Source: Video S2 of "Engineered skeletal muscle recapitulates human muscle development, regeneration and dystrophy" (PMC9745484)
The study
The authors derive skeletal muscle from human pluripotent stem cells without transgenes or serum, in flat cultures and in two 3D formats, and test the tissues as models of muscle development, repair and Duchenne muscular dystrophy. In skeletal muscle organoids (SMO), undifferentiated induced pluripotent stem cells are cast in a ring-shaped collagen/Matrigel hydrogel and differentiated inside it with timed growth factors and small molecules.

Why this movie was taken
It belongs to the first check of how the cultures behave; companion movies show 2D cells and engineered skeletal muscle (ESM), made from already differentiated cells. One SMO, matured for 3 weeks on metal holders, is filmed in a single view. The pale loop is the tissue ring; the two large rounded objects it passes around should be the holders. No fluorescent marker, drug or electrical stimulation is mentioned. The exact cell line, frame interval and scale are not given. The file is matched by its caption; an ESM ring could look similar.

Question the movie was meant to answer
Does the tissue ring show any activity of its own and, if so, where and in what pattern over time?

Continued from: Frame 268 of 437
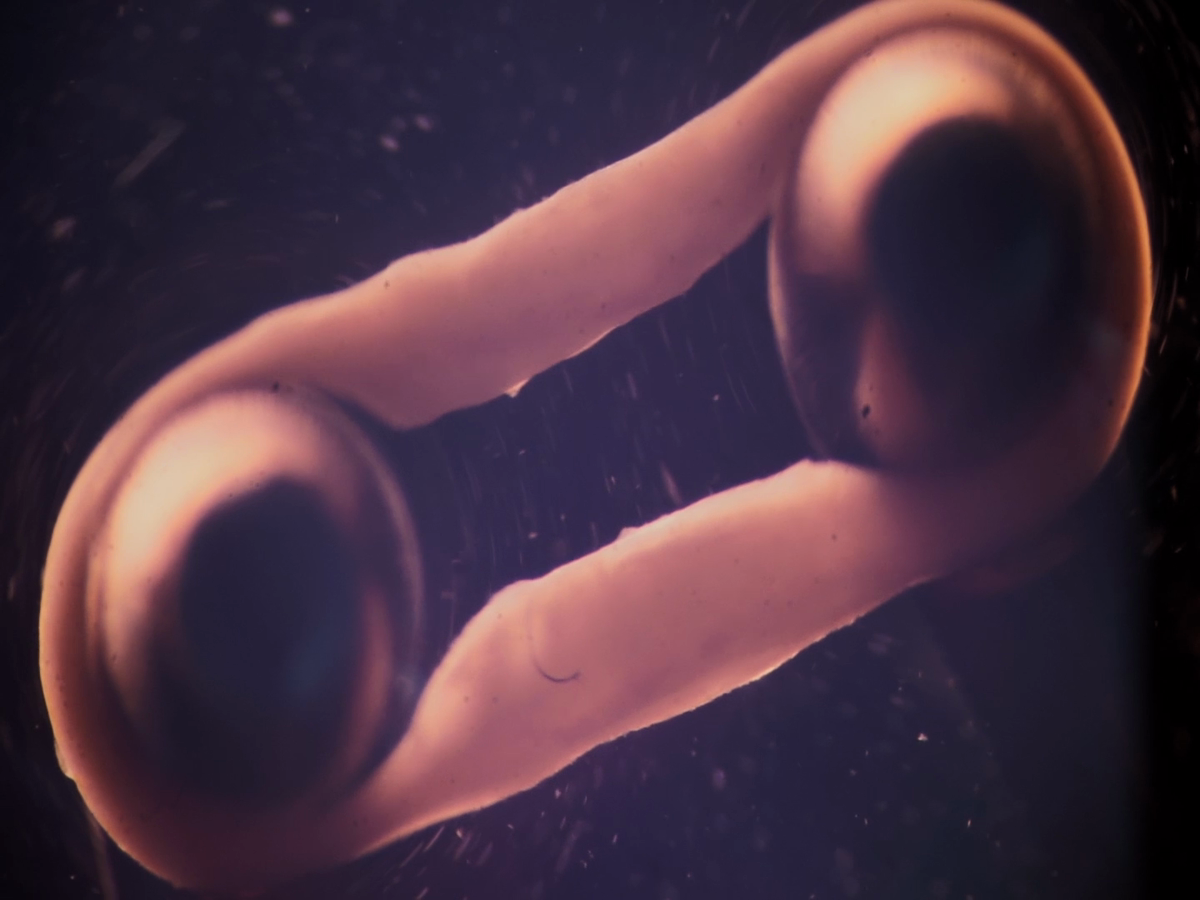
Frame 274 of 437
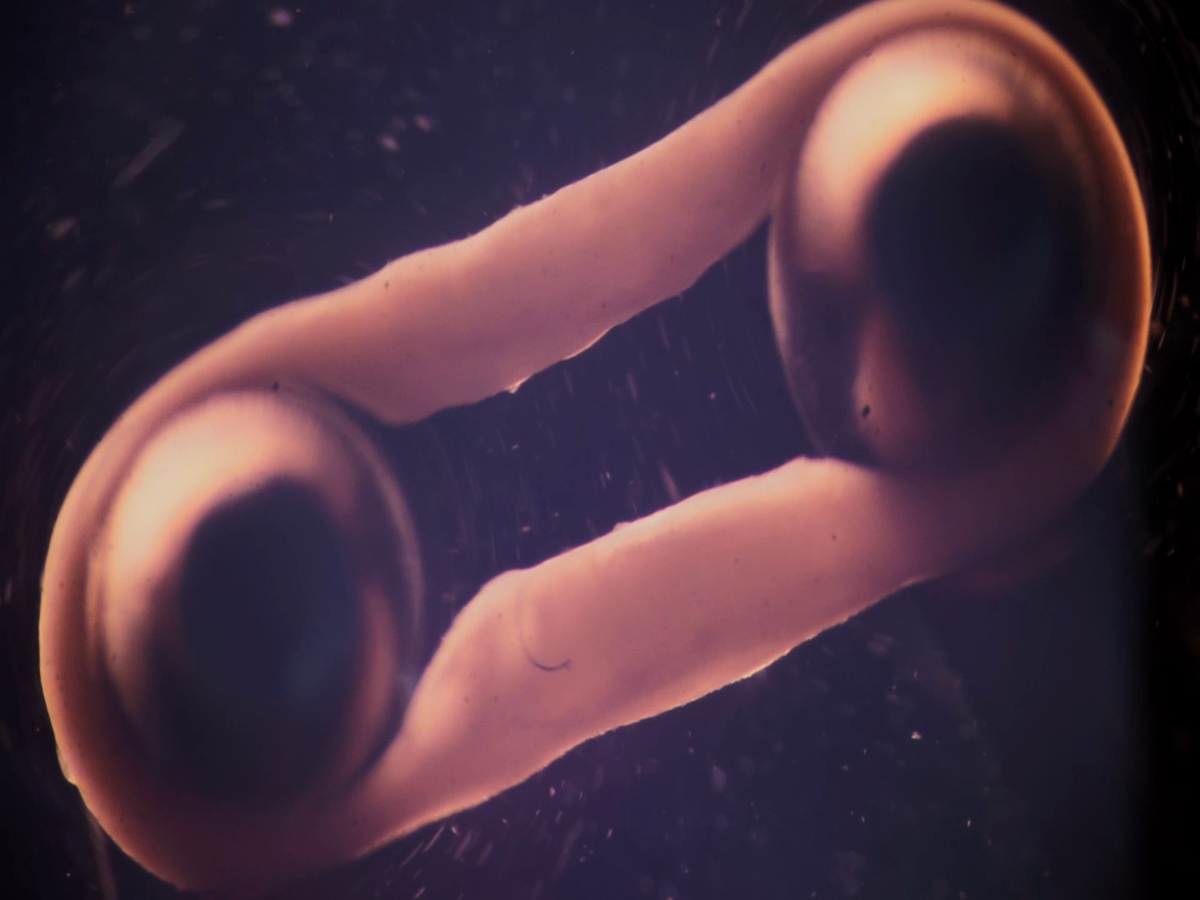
The lower arm returns to its resting line and begins to go past it, so a third, weaker contraction may be starting. The filament first continues its slow slide toward the near holder. It then swings inward with the shoulder and outer margin, crossing rest only about frame 272 and lying just inside it at the end. Most of this swing is therefore return from the outward overshoot, and only the last part needs new force.

The arm behaves differently from the first two contractions. The free arm between filament and far inner corner stays slightly longer than at rest instead of shortening, while the segment from the shoulder around the near holder is about 1% shorter. Any active fibres are therefore probably nearer the near holder this time, or the arm is passively drawn that way.

The upper arm's tag and inner corner swing outward past rest, then start back, and tissue on the near bend eases back toward its resting place, so the pull at the near-holder end of the upper arm is fading as the lower arm crosses rest.

Immature myotubes with unstable membrane potentials could set such a repeating activity; input from any neurons present is equally unproven. A periodic external disturbance remains possible, though the still holders and uneven tissue movement make simple drift unlikely.

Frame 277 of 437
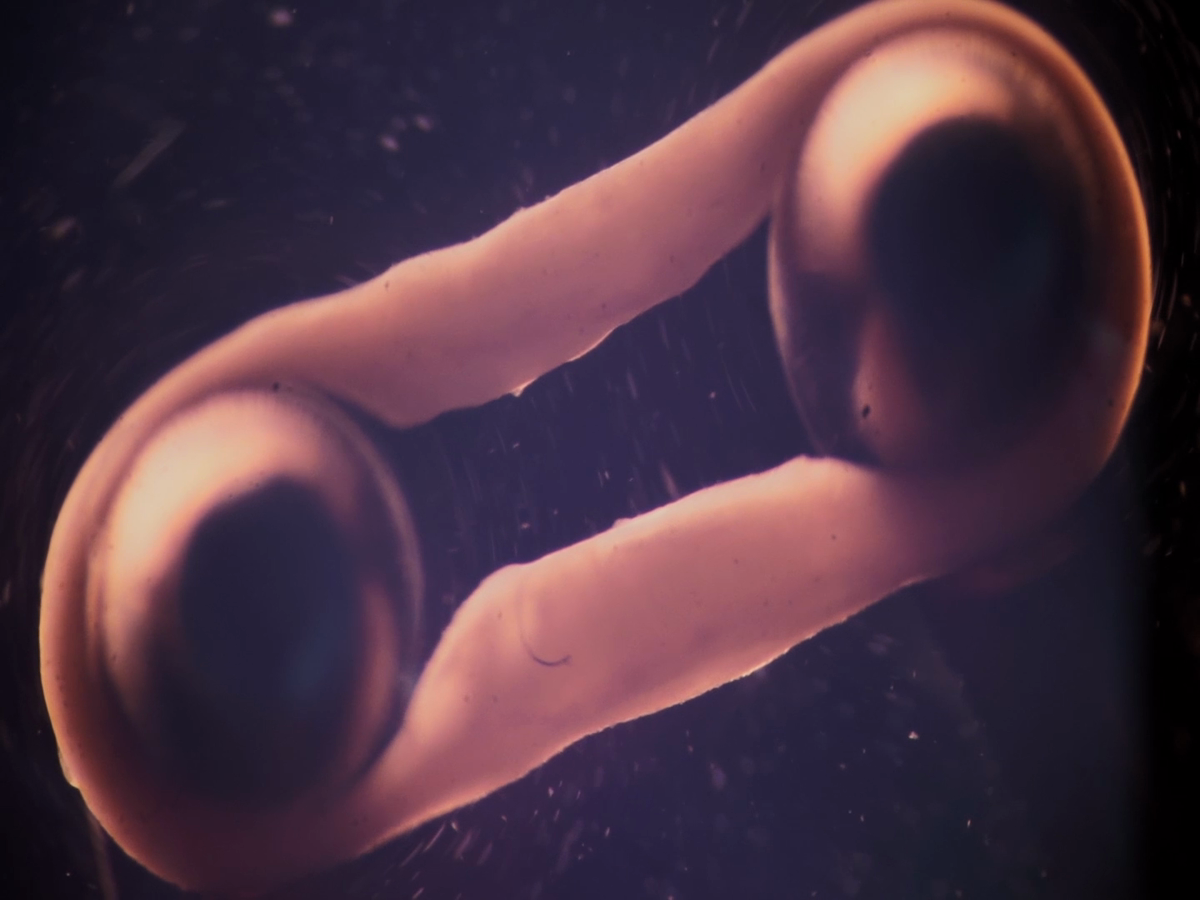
The lower arm's third inward swing continues, but more slowly, so force is approaching balance with matrix tension. The filament and shoulder move a little further inward, to about a third of the first peak, while shifting back slightly toward the far holder. The nub moves less and the far inner corner barely at all, so this last part is mostly gentle bending near the shoulder. The free arm is still no shorter than at rest, so this contraction, if it is one, is much weaker than the first two, and elastic return may supply part of it.

The upper arm meanwhile drops back from its outward position to its resting line, its tag creeping toward the far holder as the earlier pull toward the near holder fades. Because it does not yet go beyond rest, this is most simply release, not a new contraction. In the two earlier cycles the upper arm was pulled far past rest toward the far holder only once the lower arm began to let go; no such response is visible yet. The arms approach each other while the holders stay still, which argues against drift or one-way fluid push.

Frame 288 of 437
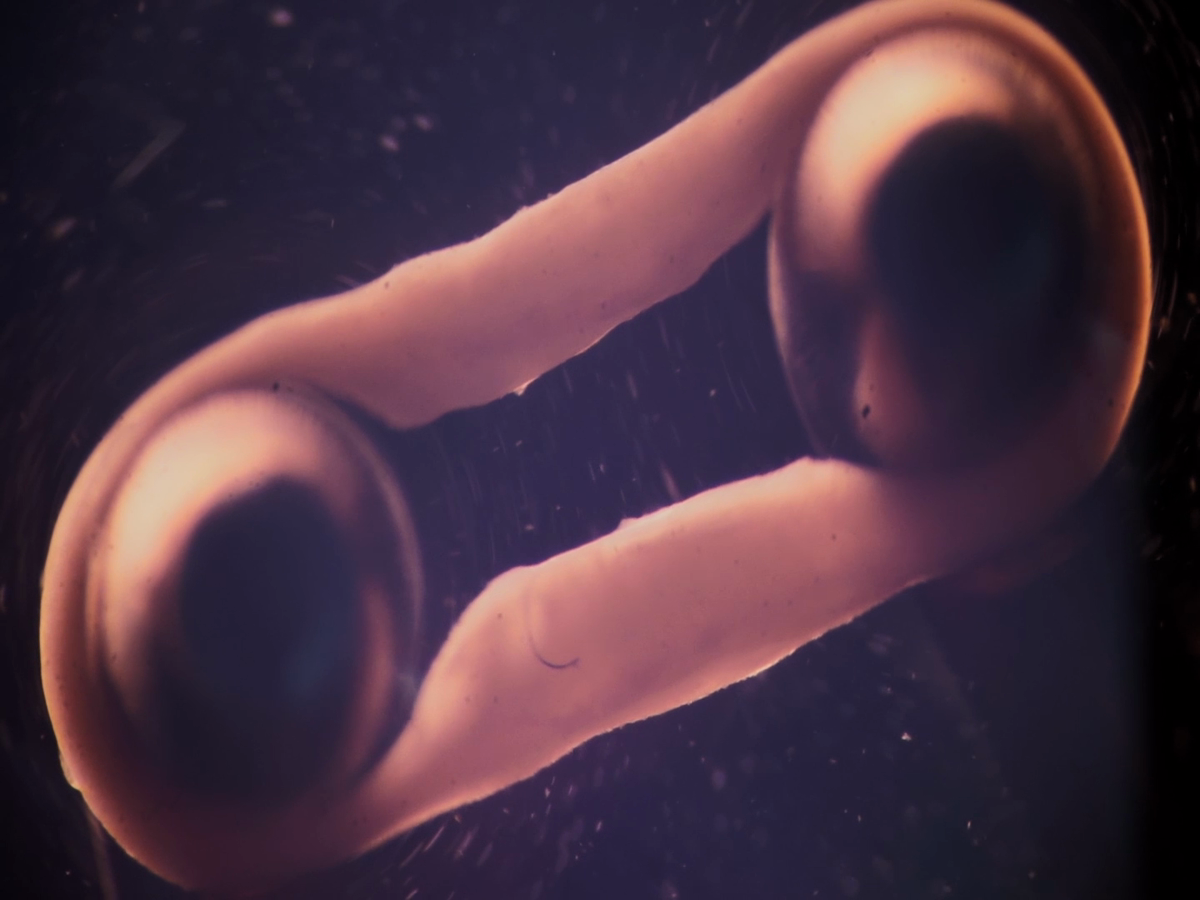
The lower arm reaches the peak of its third swing and begins to relax. The filament gains very little further inward ground, peaks about frame 280 at roughly a third of the first contraction, then turns outward while its lengthwise shift fades to nothing. The free arm shortens by only about 1%, against 5% before, so few fibres are probably contributing and passive return may explain much of the movement. Its release is slow and smooth, as expected of falling cross-bridge force and elastic recoil with no second pull against it.

The far inner corner reaches its small peak slightly before the filament and subsides with it, so the clear far-end lag of the first two releases does not recur. That fits weaker activity, in which far-end fibres take little part.

The upper arm makes only a tiny inward dip, then its tag settles at its resting place. It is not pulled toward the far holder this time, and tissue on the near bend also comes almost to rest. The far-end activity that followed the first two contractions is therefore absent, or too weak to see. Tension shared around the loop, falling as the same fibres relax, explains these last small movements simply, though overlapping relaxation in both arms is possible.

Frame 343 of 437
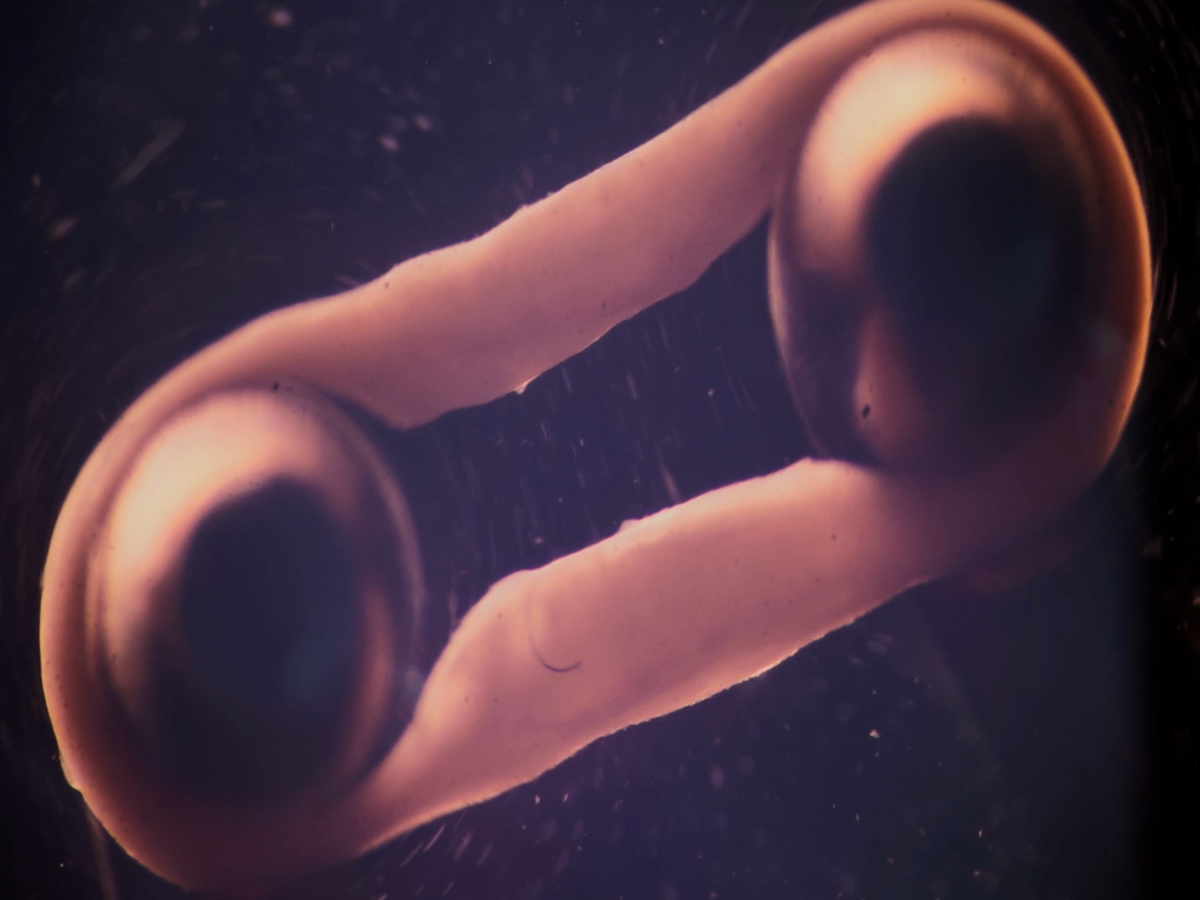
The burst of spontaneous activity has probably stopped, and the muscle ring is mechanically quiet again. Early in the interval the lower arm finishes a small outward recoil from its third, weak swing, and this time it stops at rest without overshooting. The filament and shoulder then hold their places in every frame, so cross-bridge force and matrix tension have probably settled into a steady balance. No fourth contraction appears, although the quiet now outlasts the spacing of the earlier peaks, roughly 27 and 35 frames.

The upper arm's tag and margins also stay put, so the inward swing and near-holder pull that followed the first two contractions do not recur. That upper-arm response is therefore not obligatory, though the third swing was weak and may have been too small to trigger or drag it.

A smooth decay to rest is what passive recoil looks like here. By contrast, the outward overshoots after the first two contractions probably needed active pull elsewhere in the ring.

Grouped contractions between long rests suggest that excitability rises and falls. Ion-channel inactivation, lowered calcium stores or the end of neuronal input could each stop a burst; the movie cannot distinguish them.

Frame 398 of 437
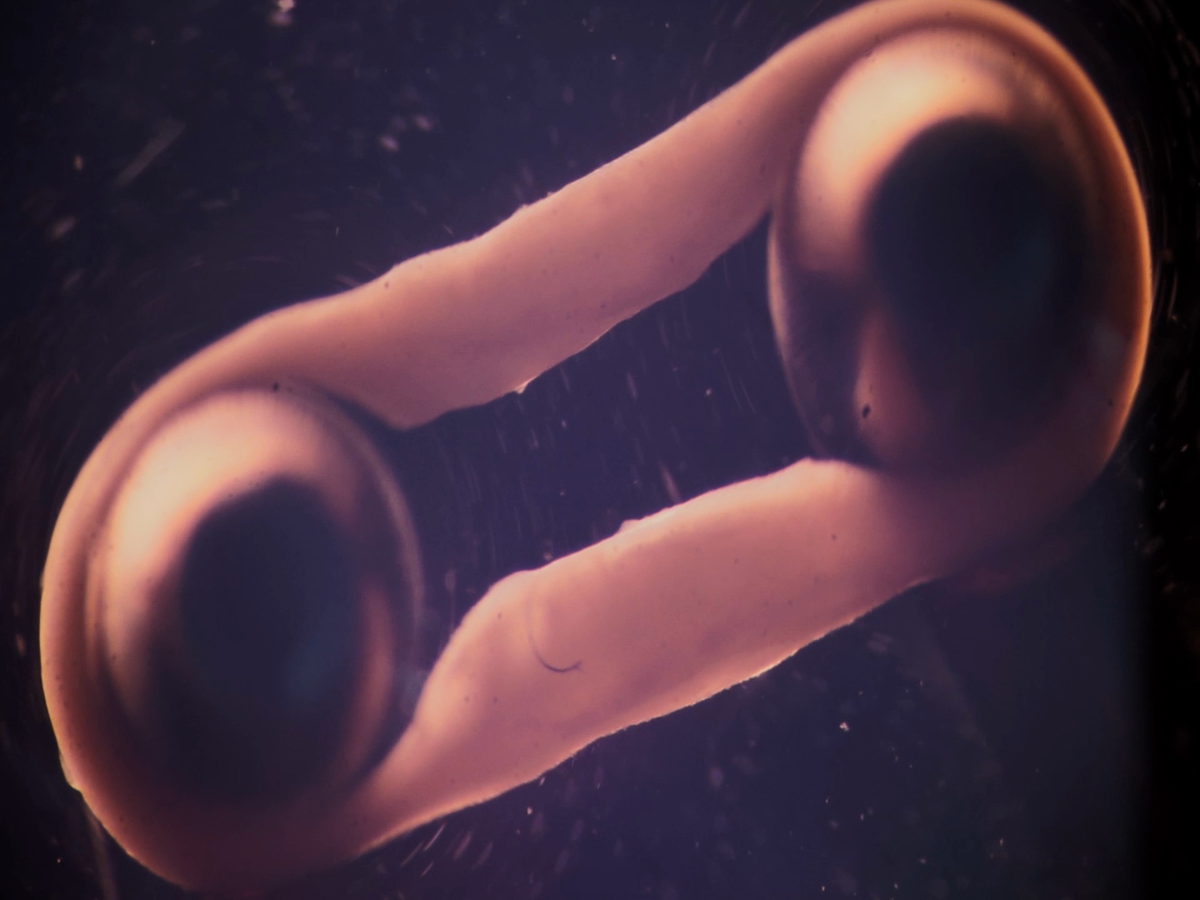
The muscle ring stays at rest, so the pause after the burst continues. The filament, nub and inner corner of the lower arm hold their places, as do the upper arm's tag and margins. No frame shows even a small twitch, so only activity too weak to move the tissue could have been missed.

Neither arm slowly tightens or sags, which suggests that the burst left no lingering contracture and that resting tension is again balanced by the holders. A particle keeps drifting through the medium outside the lower arm without the tissue following, so gentle flow alone does not move the ring. This modestly favours fibre force as the cause of the earlier swings, though a stronger disturbance is not excluded.

The fibres' spontaneous activity therefore looks episodic, not a continuous beat. With only one burst seen, the movie cannot show whether bursts recur regularly or whether the fibres are now less excitable or simply lack a trigger.

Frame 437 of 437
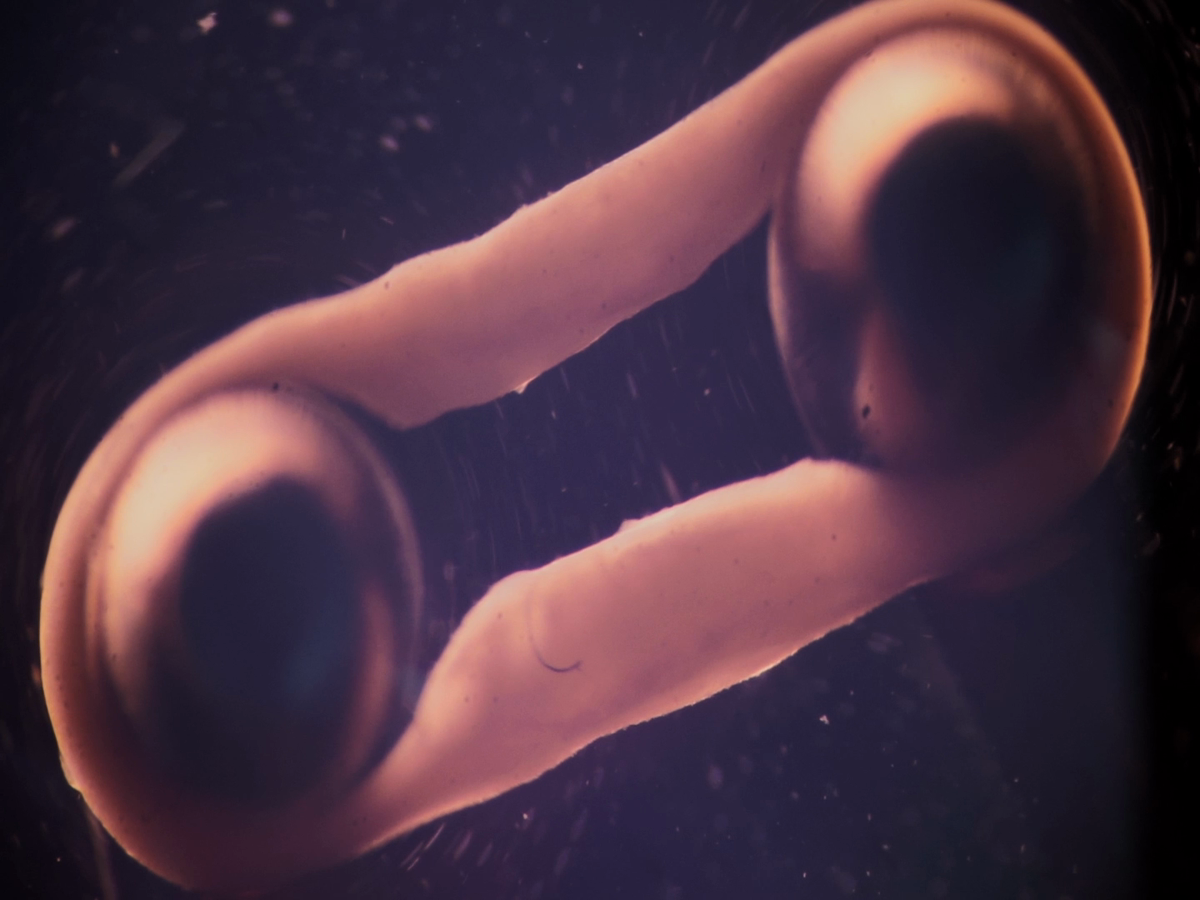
The muscle ring ends the movie at rest, with no fourth contraction. The filament, nub and inner corner of the lower arm and the tag and margins of the upper arm all hold their places, while particles keep drifting through the medium, so fibre force and matrix tension remain in balance.

This rest, roughly 140 frames, is still shorter than the quiet of about 210 frames before the burst. The lack of a second burst is therefore no sign that the fibres are exhausted or damaged; they may simply be in an ordinary pause.

Overall, the ring probably does act on its own, in one burst of two clear contractions and a weak third. The largest movements and the clearest shortening lay in the lower arm's free part, between the shoulder and the far holder; the upper arm followed the first two, pulled first toward the far holder and then back toward the near one, with some of this perhaps passive. Whether myotubes or neurons set the rhythm stays open: a calcium reporter could locate the firing cells, and blocking acetylcholine receptors could test for neuronal drive.

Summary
This ring is human muscle grown inside a collagen/Matrigel gel and held under load. In such tissue, depolarised myotubes release calcium, sarcomeres shorten, and force passes through matrix and passive neighbours. The ring stayed still for about 210 frames (real time unknown). From frame 211 the lower arm's free middle swung inward by a fifth of its width, peaked at about 218 and fell back through rest by 223. It went on outward, by half as much, until 231. A second inward swing crossed rest at about 238, peaked near 246 and again overshot outward until 258. A third crossed rest only at about 272, peaked near 280 at a third of the first, and decayed to rest by about 297 without overshoot. In the first two, the free arm between its filament and the far holder shortened by about 5%, while the segment around the near holder lengthened; in the third it shortened by about 1%. The upper arm joined about ten frames after the first onset, pulled toward the far holder and then back toward the near one, and did the same after the second contraction. The ring was then quiet to frame 437, with its landmarks back in place.

Muscle force is probable, but inferred; the third swing may be largely passive return.

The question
The movie answers this largely. The ring moves without any mentioned stimulation, in one episode of two clear contractions and a weak third between long rests (rest, frames 1–210; movement, 211–297; rest to 437). The peaks are about 27 and 35 frames apart. Movement is regional: at frame 219 the lower arm is bent and shortened while the upper arm and holders hold still. It then passes to the upper arm and to tissue sliding around the near holder.

The holders stay fixed and a particle outside the ring drifts steadily. Particles between the arms shift with the swings, but less than the lower arm, and at frame 219 the upper arm beside them does not follow. So camera movement or fluid push is a poor explanation. The companion ESM ring also rests, then swings one way and past rest the other way before settling, in two isolated events; there both arms start together. The movie cannot name the firing cells or establish a recurring rhythm.

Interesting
1. The lower arm bows sideways as it shortens, and its outer margin becomes more hollow at frame 219. A taut band shortening evenly should straighten, so active fibres may be off-centre or oblique, or the arm may roll. I am fairly sure of the bending and shortening, less of their cause. Side-view imaging, calcium imaging and later sarcomere staining would test this.

2. After each strong contraction the lower arm overshoots to the far side of rest, just as both arms are drawn toward the far holder. Passive recoil should stop at rest, as the third swing does. So activity may pass from segment to segment around the ring (moderate confidence); rolling or stored twist could also contribute. Blocking myosin should stop movement of muscle origin; calcium imaging along the ring, or cutting one arm, would separate travelling activity from coupling.

3. Activity is clustered and fades by the third swing. This could be a waning burst from myotubes or neurons (low confidence, one episode). Other aneural human muscle bundles, made from primary cells, also twitch spontaneously, typically for only a few days (PMC4337710), so neurons are not required. Long recordings with calcium and holder-force readout, with tetrodotoxin or acetylcholine-receptor block, and deliberate taps as controls, would test this.

